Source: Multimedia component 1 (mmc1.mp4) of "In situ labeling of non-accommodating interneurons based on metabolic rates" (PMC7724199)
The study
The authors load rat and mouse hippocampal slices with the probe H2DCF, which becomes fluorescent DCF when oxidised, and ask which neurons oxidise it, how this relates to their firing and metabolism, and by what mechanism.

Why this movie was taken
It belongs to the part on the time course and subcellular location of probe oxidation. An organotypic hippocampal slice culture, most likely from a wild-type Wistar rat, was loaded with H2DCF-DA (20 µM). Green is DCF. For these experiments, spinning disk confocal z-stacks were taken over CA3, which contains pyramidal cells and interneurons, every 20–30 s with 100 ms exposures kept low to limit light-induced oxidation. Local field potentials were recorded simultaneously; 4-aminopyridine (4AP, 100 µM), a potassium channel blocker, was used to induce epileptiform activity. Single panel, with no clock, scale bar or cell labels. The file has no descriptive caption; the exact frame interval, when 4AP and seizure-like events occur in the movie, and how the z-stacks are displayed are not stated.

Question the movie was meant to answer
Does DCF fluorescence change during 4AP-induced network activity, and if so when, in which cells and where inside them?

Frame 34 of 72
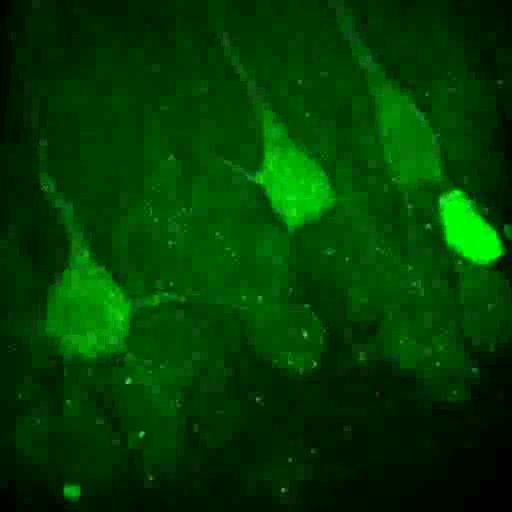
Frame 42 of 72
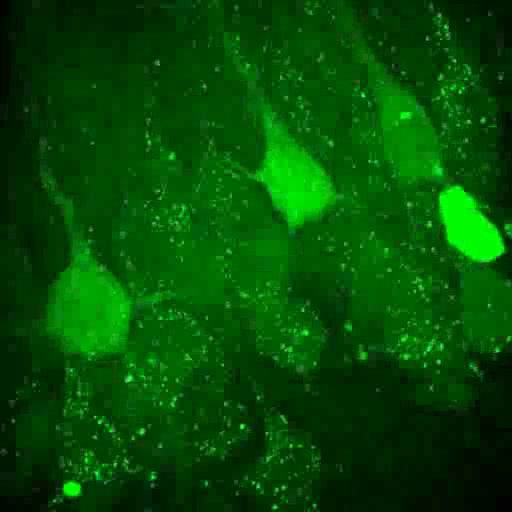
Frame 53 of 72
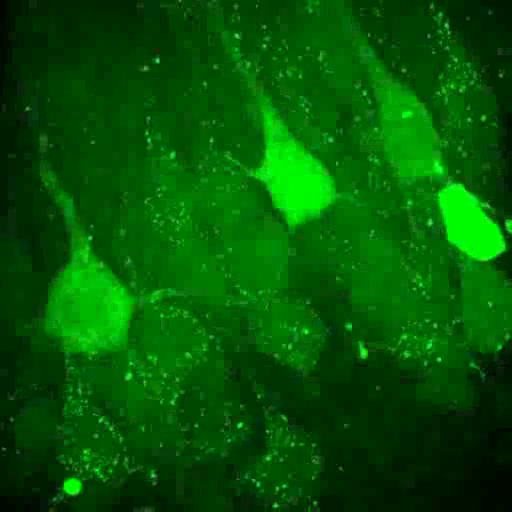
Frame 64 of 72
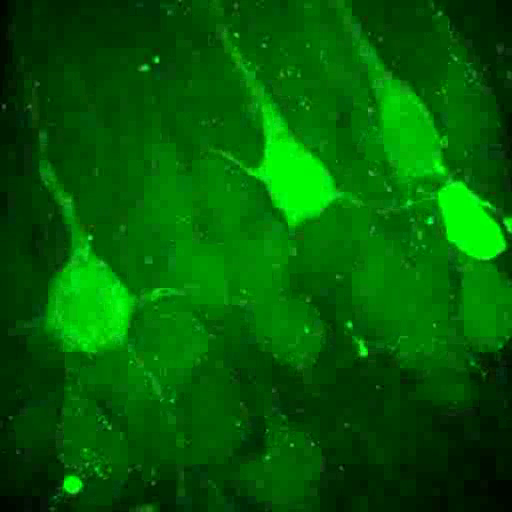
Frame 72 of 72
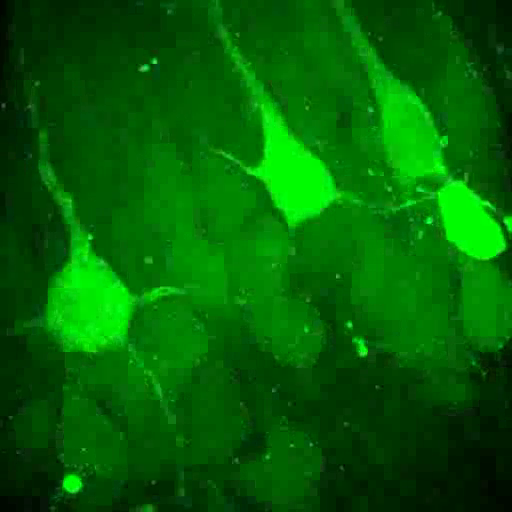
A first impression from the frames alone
DCF appears in two modes: puncta in dim cells, diffuse signal in bright cells, with puncta giving way to diffuse signal. Seen: puncta crowd the dim somata at frames 39-57 but are sparse in the bright somata. By frames 64-72 the same dim somata are smooth, with their raised diffuse signal and outlines kept. Known: DCF can accumulate in organelles and can cross membranes. Inference: organelles may make or hold the product first and then release it, for example on depolarisation or lysosomal leak; bright cells may have passed this stage before imaging. The oval cell, punctate at frame 1 and uniform later, could show the same sequence earlier, although saturation hides its puncta. Masking and compression smoothing are alternatives.

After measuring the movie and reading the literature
Seizure-linked dye spots fade as cells brighten
In a hippocampal slice, an oxidised dye suddenly appeared as dots in 7 of 7 dim cells measured and then gave way to an even glow, which the source paper already reports; whether the three bright cells truly lack these dots cannot be told, because a bright background can hide them.

Two tests that the release idea needs did not succeed. I weighed the lost dot signal against the gained glow, but the answer depends on how the movie's brightness was scaled: the faster diffuse rise at onset holds in 7 of 7 dim cells for two scalings and in only 1 of 7 for a third. And no organelle dye or raw stack exists to say where the dots sit. I therefore make no claim on how much of the glow comes from the dots.

What is seen is solid within this one field. Between frames 37 and 44, fine texture rises in 7 of 7 dim cell bodies, and it falls again in 7 of 7 by frame 71, though not fully: 4 of 7 stay above their starting value. Spots picked at frame 41 then lose brightness in 7 of 7 cells while their surroundings gain it, so the spots are not simply buried by a rising background. Bleaching of the spots remains possible. The movie is heavily compressed, but the cleaner published stills show the same course.

This sequence is the paper's own result. Its text describes spots followed by a homogeneous rise and cites this movie; Fig. 3Ac plots it beside a seizure-like event. Fig. 3Ba shows the cytosolic trace dipping at seizure onset and climbing as the mitochondrial trace falls, which supports the authors' redistribution reading. They call the organelles presumed mitochondria. Rotenone lowers labelling, which implicates respiration but does not locate the dye. Lysosomal leak and depolarisation are untested.

The remaining point is the contrast with bright cells. Of three bright pyramidal-like cells, two show no added texture, and the third shows a single spot. When I placed dim-cell dots in the bright cells by keeping the brighter value at each pixel, nearly all vanished in the two brightest: 6 of 7 donors in one and 7 of 7 in the other. If dots added to the background they would have shown. The movie's projection is not stated, so hiding is the simpler account. The third cell should have revealed dots from 3 of 7 donors and did not. Against a general rule, the paper's Fig. 3Ca shows a bright interneuron with visible dots in another field.

The oval cell cannot serve as an earlier example, because its spots are lost in saturation after about frame 22.

Verdict: a real observation, already reported and plotted; the cause of the fade is open, and the bright-cell difference is probably a limit of detection.

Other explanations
1. Bright cytosol hides dots (bright/dim difference): about 70%. For: placed by a maximum rule, dots from 6 of 7 donors in the left soma and 7 of 7 in the middle soma barely change SD; Fig. 3Ca shows a bright interneuron with visible dots in another field. Against: if dots add to cytosol they would show (SD about 10-13). In the right soma 3 of 7 donors (d2, d4, d7) should show even by the maximum rule and such dots are absent apart from one spot. The projection of the movie is not stated.
2. Some bright cells truly lack the stage: about 15%. For: the right soma, 1 of 3; the other two are uninformative. Against: Fig. 3Ca and the Fig. 3 legend.
3. Dots bleach while oxidation continues in the cytosol: about 25% as a contributor. Fits 7 of 7 falling sites as well as release does; no test available.
4. Dots merely buried by rising background: under 5%; sites fall in absolute value in 7 of 7.
5. Compression alone: under 10%; published stills show the fade.
6. Lysosomal store and leak: about 10%; no marker.
7. Focus drift: under 10%; outlines stay and fine late processes appear.

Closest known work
PMC7724199 (source, opened): same field, sequence and reading. Left as new: only the unremarked, and probably masked, lack of added dots in bright somata here.
PMC10152677 (opened, passages): DCF puncta in plant guard cells co-localise with Mitotracker, with signal also in cytosol and nuclei. Same: punctate DCF assigned to mitochondria, there by a dye. Differs: plant cells, hormone treatment, no dot-to-diffuse handover in the passages read.
PMC9329753 (opened, passages): argues DCFH2 sits in the cytosol, limiting it as a mitochondrial probe; hepatocytes and cell-free assays.
PMC4013606 (search abstract only): DCF in hippocampal slice cultures after kainate; no subcellular sequence in the part seen.

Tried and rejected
Per-cell balance of dot loss against diffuse gain: withdrawn, since it depends on unknown display scaling. First peak count, unsmoothed: replaced, because it undercounted blocky frames and gave a filter-dependent rise in the left bright soma. Dot sites chosen at frame 44 could fall by selection, so they were rechosen at frame 41 and followed from frame 44; they still fall in 7 of 7. Right soma's rise: one spot. Oval cell as an earlier example: untestable because of saturation. Eight literature searches found no closer paper than the source.

